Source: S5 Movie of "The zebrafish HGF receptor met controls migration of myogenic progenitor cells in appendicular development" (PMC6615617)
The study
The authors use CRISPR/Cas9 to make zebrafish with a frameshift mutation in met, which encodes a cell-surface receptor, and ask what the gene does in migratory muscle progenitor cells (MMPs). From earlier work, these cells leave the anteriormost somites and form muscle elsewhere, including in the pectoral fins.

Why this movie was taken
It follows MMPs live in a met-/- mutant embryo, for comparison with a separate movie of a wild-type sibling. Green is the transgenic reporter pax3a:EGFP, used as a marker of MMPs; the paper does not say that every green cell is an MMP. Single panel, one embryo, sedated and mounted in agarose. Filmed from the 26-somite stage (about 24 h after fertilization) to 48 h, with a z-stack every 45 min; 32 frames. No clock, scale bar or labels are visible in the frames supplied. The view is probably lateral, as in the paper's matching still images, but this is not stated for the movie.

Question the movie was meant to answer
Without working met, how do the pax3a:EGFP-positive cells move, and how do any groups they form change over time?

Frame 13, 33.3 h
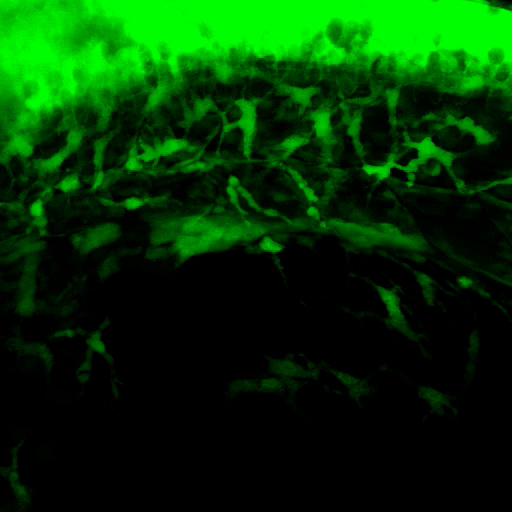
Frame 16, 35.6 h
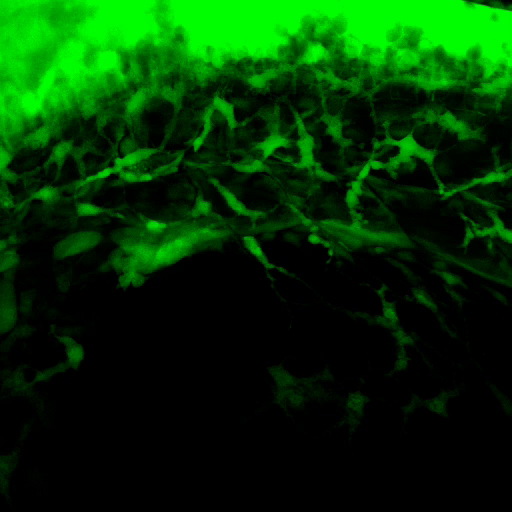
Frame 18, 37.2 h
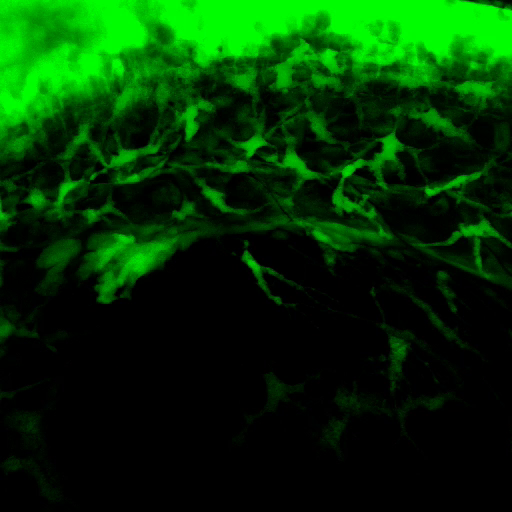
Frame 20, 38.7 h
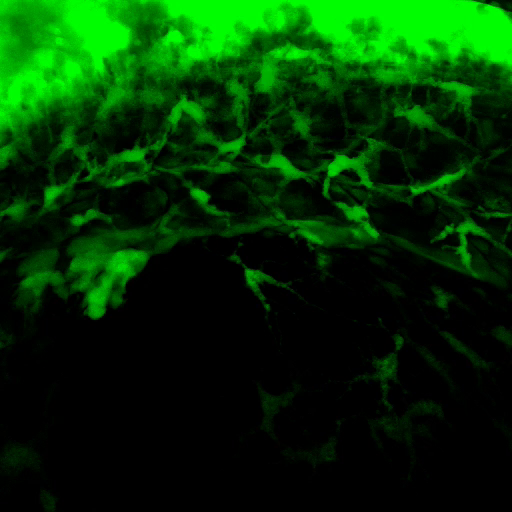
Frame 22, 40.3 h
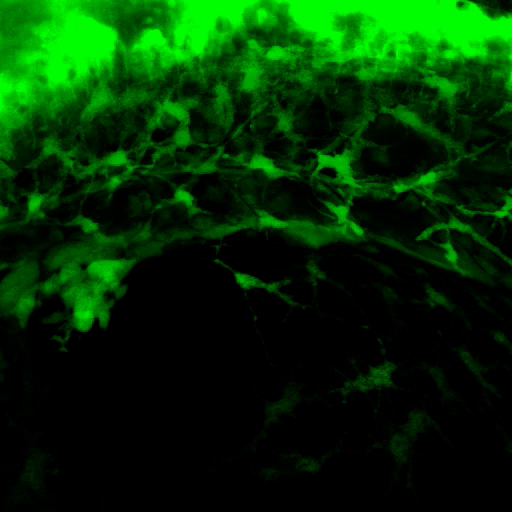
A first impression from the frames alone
A marginal patch starts collective outgrowth despite the met mutation, but late. The frames show a ventral corner at about 33 h, small lobes by 35.6 h, packed parallel fingers at 37.2 h and rounded lobes by 40.3 h, all advancing beyond the trunk's drift. In mouse, loss of Met blocks de-epithelialization. Here the front is mobilised while the dorsal side stays joined. Inference: Met may set the timing and efficiency of release rather than permit protrusion. Maternal Met, residual Met or a second receptor are alternatives.

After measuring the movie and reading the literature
Fin muscle cells leave late without Met
In one zebrafish embryo lacking working Met, future fin muscle cells still push out of the trunk together, but they start about five to seven hours later than in the one normal embryo filmed for comparison; whether losing Met causes the lateness is untested.

The tests that would decide the causal claim, several staged mutants beside siblings and maternal-zygotic mutants, cannot be run on these files. What follows rests on one mutant and one wild-type embryo.

The observation stands. In the mutant, the large pax3a:EGFP patch on the ventral trunk margin keeps a smooth edge until about 32 h, forms a corner at 32-33 h, small lobes at about 35 h, packed fingers by 37 h and rounded lobes by 39-40 h, its dorsal side still joined to the margin. The trunk slides far to the left during filming, so most leftward travel is drift. Ventrally the front gains about 64 px on the local trunk between frames 12 and 22. The method recovered a known shift, and saturation and repeated frames are excluded.

The wild-type movie shows the same sequence: fingers leave the margin, round up and pack into the fin-bud cluster. Collective outgrowth is therefore normal. The mutant differs in timing and yield. Across ten combinations of threshold and drift correction, its front reaches the first 20 px 4.5-7.5 h later. It then moves a fifth to a third more slowly. The cluster later fragments and remains small, whereas the wild-type cluster is large.

Could the mutant simply be younger? Wandering cells, probably neural crest, enter the yolk field only about 1-2 h later, and the mid-flank crest line is no later. That argues for a specific delay. Against it, the wild-type movie appears 4-5 h behind the paper's own fixed images, and an oval group beside the mutant patch also leaves late. If that is the sternohyoid group, the delay is not confined to the fin. A shortage of cells could also make the front appear late.

The source paper already says that mutant cells delaminate and that some migrate in spite of lacking Met. It says the clusters are identifiable at 28 hpf in both genotypes, which goes against a simple delay, although its pictured mutant still has the fin group at the border. It does not time onset. Mouse Met mutants are described as failing to de-epithelialize, and mouse Braf loss as leaky. No zebrafish onset measurement was found among openly licensed papers; the 2004 morphant study was not opened.

What remains is a measured lag in one pair of embryos, of modest interest. That Met sets timing instead of permission is not shown: staging, cell number and residual or maternal Met are all open. Somite-counted siblings and maternal-zygotic mutants in one mount would decide it.

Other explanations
1. Staging, temperature, mounting or movie-timing difference (30% as the main cause). For: the 4-5 h offset between S3 and the fixed series, and the late oval group if it is the sternohyoid. Against: crest clocks differ by about 1-2 h or less. Not excluded.

2. Too few cells, so the front appears late though each cell leaves on time (about 30%, overlapping the best reading). For: the paper reports few cells entering the cluster and low proliferation; the mutant cluster is smaller. Against: a large smooth patch sits still on the margin at frames 6-12. Cells could not be counted in these projections.

3. Residual, maternal or alternative receptor activity allows the escape. Compatible, untested; S1 Fig shows reduced met RNA at 48 hpf, not absence of protein.

4. Drift, focus, threshold or brightness artefact (under 5%): positive lag in all 10 analysis variants, and shape changes.

5. Patch is not the fin cluster (about 10%): no lbx label.

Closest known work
Nearest opened paper: PMC6615617 (the source). Same movies; reports delamination and some migration without Met and a reduced fin cluster, and its Fig 6 shows a 28 hpf difference by eye. Left as new: only the measured onset lag and modestly lower front speed in one embryo pair.

PMC6004694 (opened, passages): reviews that ventral dermomyotome cells do not de-epithelialize in mouse Hgf or Met mutants and that other mechanisms must move hypobranchial muscle precursors in shark and lamprey. No timing in zebrafish mutants.

PMC5148607 (opened, passages): mouse Braf loss impairs but does not abolish delamination. Similar leaky phenotype; different gene and species, no live onset measurement.

PMC11009301 (searched for pectoral fin, fin muscle, hypaxial and maternal: no match). PMC13174448: abstract opening only. Haines et al. 2004 (zebrafish met morphants): known only through citations, not opened, so it may contain related timing.

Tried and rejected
The earlier statement that the front moves at half speed was withdrawn: a common 6 h window gives a fifth to a third slower. A single global drift correction was replaced by local windows, because vertical drift differs along the trunk (+49 px left, -22 px right). Dorsal brightness was rejected as a staging clock: field and gain differ. The sternohyoid was rejected as a firm clock: two candidate groups in S5 give opposite answers. Micrometre conversion (no scale) and lobe or cell counts (overlap in projection) were not attempted.

